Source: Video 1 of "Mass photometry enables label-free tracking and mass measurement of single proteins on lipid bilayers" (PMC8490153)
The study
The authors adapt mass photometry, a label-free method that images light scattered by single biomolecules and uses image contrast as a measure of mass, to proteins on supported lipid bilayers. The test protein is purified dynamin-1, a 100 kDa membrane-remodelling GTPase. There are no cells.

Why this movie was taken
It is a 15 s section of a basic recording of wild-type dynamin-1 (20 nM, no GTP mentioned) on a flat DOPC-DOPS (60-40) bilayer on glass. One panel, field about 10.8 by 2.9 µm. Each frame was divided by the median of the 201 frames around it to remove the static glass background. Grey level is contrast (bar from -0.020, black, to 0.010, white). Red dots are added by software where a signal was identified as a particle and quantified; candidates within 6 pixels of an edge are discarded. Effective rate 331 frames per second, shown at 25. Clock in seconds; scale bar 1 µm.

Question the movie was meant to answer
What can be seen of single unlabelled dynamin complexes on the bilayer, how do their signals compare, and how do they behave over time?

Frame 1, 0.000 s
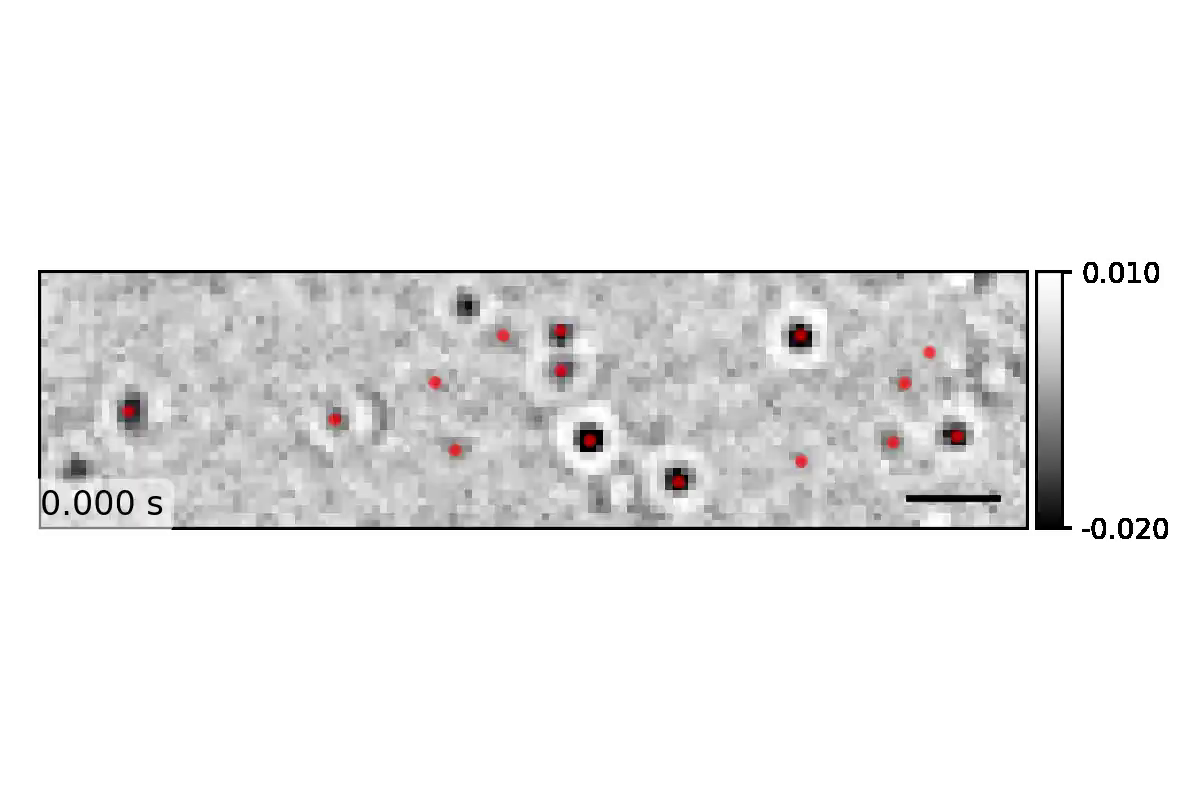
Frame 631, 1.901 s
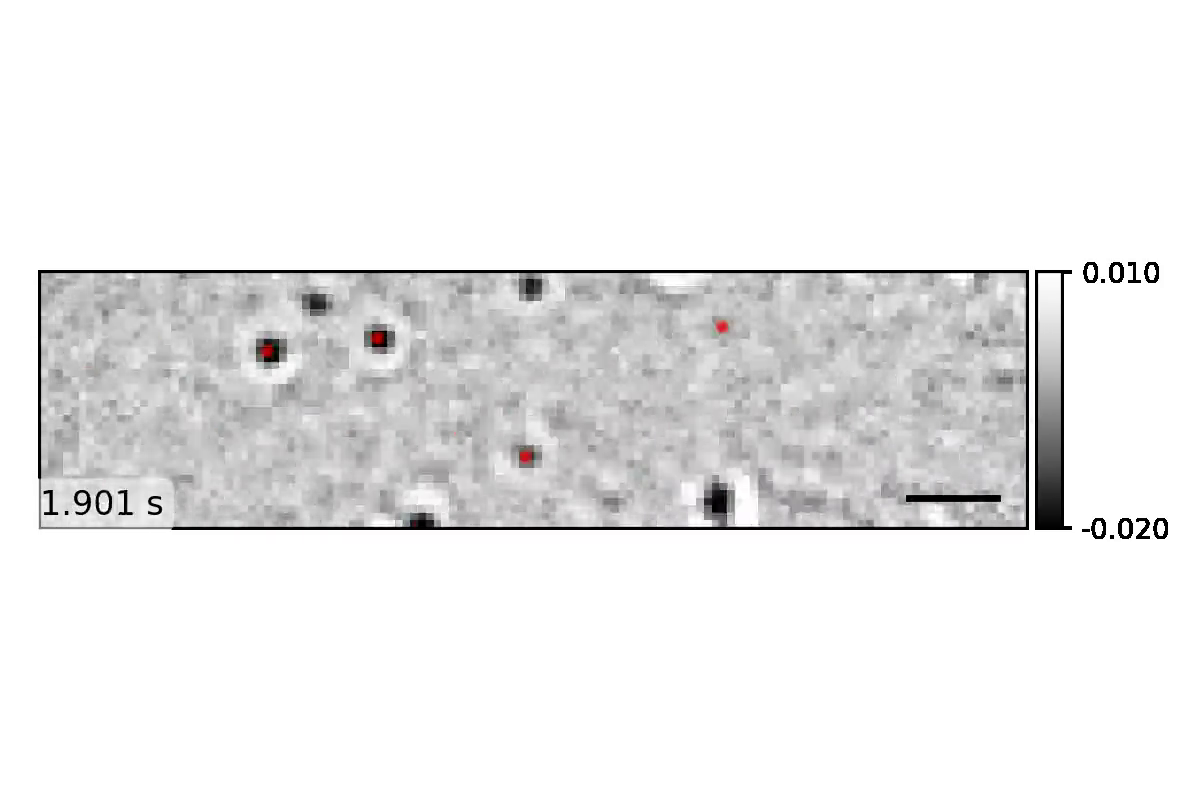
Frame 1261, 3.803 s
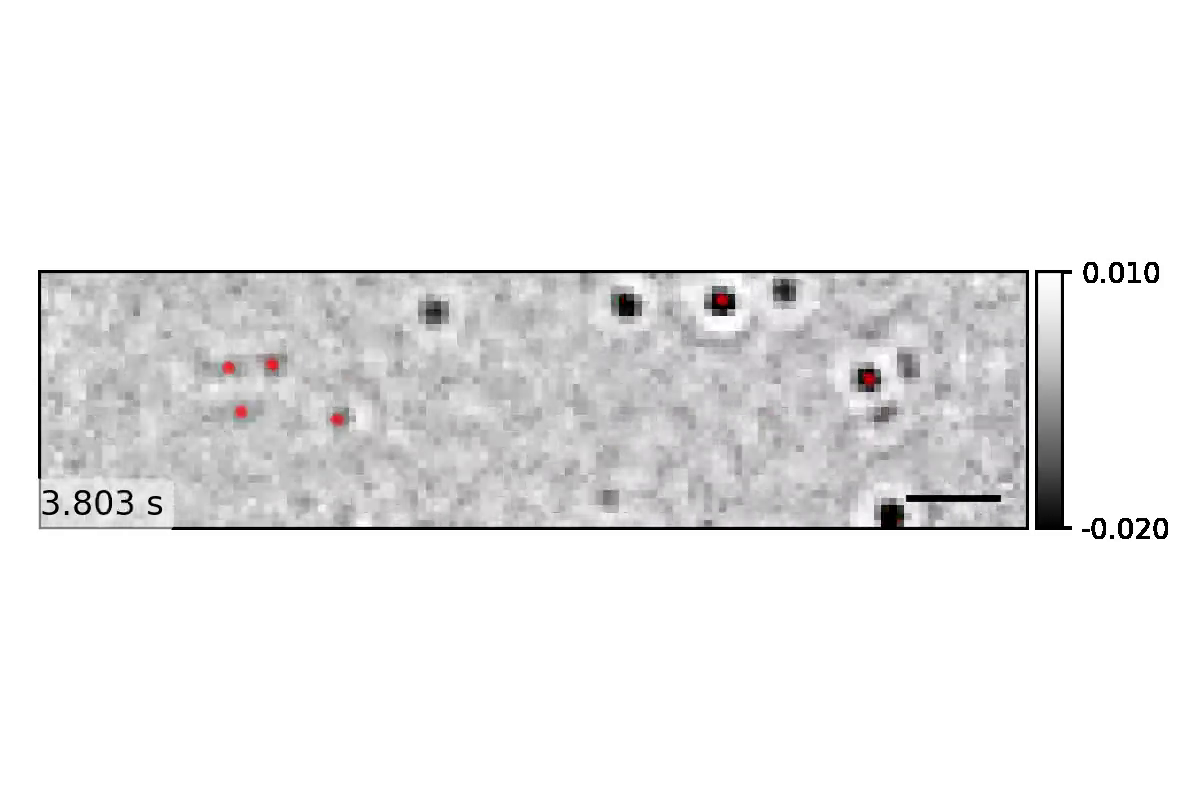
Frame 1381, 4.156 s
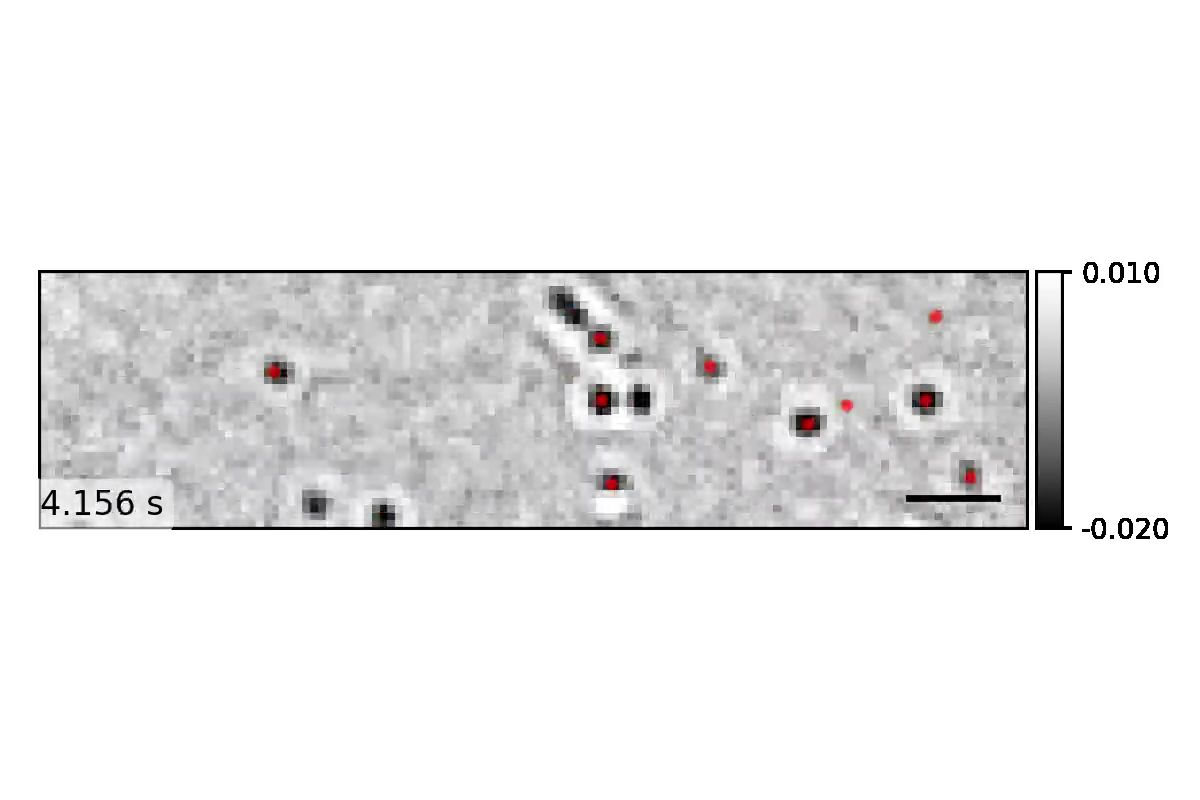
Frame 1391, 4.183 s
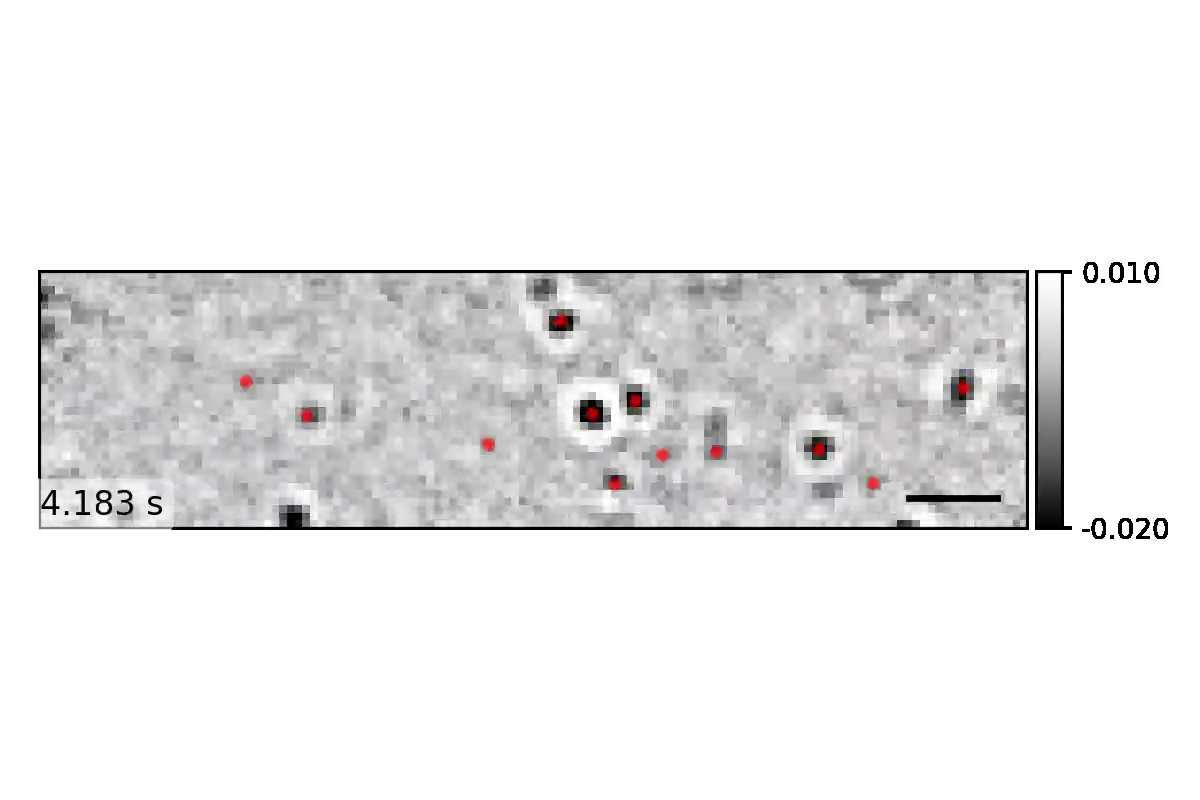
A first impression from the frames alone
Permanent sites hold a scatterer that swings about a fixed point while the free complexes turn over. Seen: at each point a dark signal lies 0.1-0.25 µm to varying sides of a pale patch whose position barely changes. The lower-centre site shows it at 0.869, 2.146, 3.450, 4.156, 6.275, 7.307, 12.468, 13.907 and 14.641 s. The left-of-centre site shows it at 0.000, 3.450, 6.872, 10.322, 13.690, 14.206 and 15.048 s. My notes found imprints in about 44, 23 and 20% of looks at the three sites, against about 3% elsewhere. Known: dividing by a roughly 0.6 s running median leaves a pale imprint only where something sits for much of that window. Inference: one tethered object per site, such as dynamin at a bilayer defect, an unfused vesicle or a lipid tubule stub. The background mentions no immobile or tethered fraction. If these objects are dynamin, they are a second bound state whose contrast, and so apparent mass, is distorted by the median.

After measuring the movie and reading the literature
Small objects wobble at fixed membrane spots
At three fixed spots on an artificial membrane something small wobbles within a few tens of nanometres for most or all of a 15-second movie, leaving a pale mark through the background correction, but it may be a membrane flaw or impurity rather than the protein being studied.

What could not be tested comes first. There is no movie of this area before dynamin was added or after washout, and raw frames are not available. The nature of the objects, and what holds them, therefore remain open.

What is seen is firm for one movie. Most dark spots are complexes that wander freely. At three fixed points a dark signal sits beside a pale patch again and again. With passing complexes masked, the pale patch beat the 99th percentile of controls in 24 of 24 windows at the lower-centre site, 25 of 25 at the right-edge site and 16 of 21 at the left-of-centre site; no control point of 77 did so in more than 12% of its windows. An unguided scan also found a fourth point, in the corner.

At all three reported sites the two main patterns of change are dipoles, as sideways motion gives; controls do not show this, and neither does the corner. A model of one moving spot fits better than at 17 control points, and recovers simulated tethered spots. Movement is roughly 35-70 nm per axis, best measured at the lower-centre site. Sites move independently, so the stage is not shaking. A pale imprint is what a running median leaves when an object stays in place.

Several results limit the claim. Real sites fit worse than simulated tethers. The fitted contrast at the left-of-centre site is at noise level in 5 of 10 time blocks. Motion at two sites stays correlated longer than a simulated 40 ms tether allows. Several complexes taking turns at a sticky spot cannot be excluded: strong detections within three pixels are raised at the lower-centre site and slightly at the left one. Stricter counting of imprints did not reproduce the first reader's percentages. Video 2, the only other testable movie, has no such site.

Are these objects dynamin? Their contrast allows it. But the paper's own protein-free bilayer shows particle-like features near 150 kDa that a long median window does not remove, and its supplement warns of impurities, defects and immobile particles. An ordinary bilayer feature is therefore the likelier identity, especially at the two fainter sites.

One practical point remains. The software placed 227 marks within three pixels of the left-of-centre site, against 51 +/- 10 at control points, and 94 at the lower-centre site beside the excluded margin; only 6 fall at the right-edge site, which lies inside that margin. Whether such marks survive the later track filters was not tested.

The observation is confirmed. The reading as a confined scatterer is supported; a tether and a second dynamin state are not shown.

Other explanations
1. Stage vibration or drift over fixed scatterers (under 3%). Against: no cross-site correlation, 3 of 3 pairs.
2. Chance passing complexes (under 3%). Against: no control point of 77 exceeds p99 in more than 12% of windows.
3. Flicker in brightness or focus at a fixed object (about 5%; likelier at the corner). Against at A, B, C: odd modes in both leading components. For, at the corner: its main mode is even (0.11).
4. A sticky site occupied by different complexes in turn (about 15%). For: strong detections within 3 px are 58 at A, 19 at B and 17 at C, control mean 8.2, p95 17, max 24 (A may include its resident); B has 33 within 6 px in the last tenth, above the control p99 of 22 but below the maximum of 40. Against: ordinary counts at 3-6 px (34, 43, 31; p95 48) and longest runs of 10 and 12 frames at A and B (control p95 20).

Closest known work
Nearest: PMC8490153 (source, opened): immobile or improperly bound particles, and particle-like features on protein-free bilayer (Extended Data Fig. 9). Left as new: that in Video 1 three fixed sites last for most or all of 15 s, move sideways within tens of nanometres, and are imprinted in the median.
PMC8490154 (opened in passages): the companion median method for MinDE. Same optics: the median is a good background only if molecules cross a spot occasionally, and the window must let particles move away. No fixed confined sites in the passages read.
PMC6226389 and PMC4997016 (openings of abstracts only): harmonic confinement in tracks, and gold-labelled lipids by iSCAT; neither concerns median imprints in the part seen.
Five searches gave nothing closer (37 make six in all).

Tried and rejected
Common stage motion: not seen. Brightness or focus flicker: rejected at A, B and C, not at the corner. Attraction of complexes from around the sites: no excess at 3-6 px. Late capture at B: above control p99 but within the control maximum, so not claimed. Local SD: dominated by passing complexes, B not separated from controls. The supplement's 0.008 density threshold could not be applied because its units are not given. Radius-4 parity separates the sites weakly. Only every ninth frame was decoded, so faster motion was not measured.

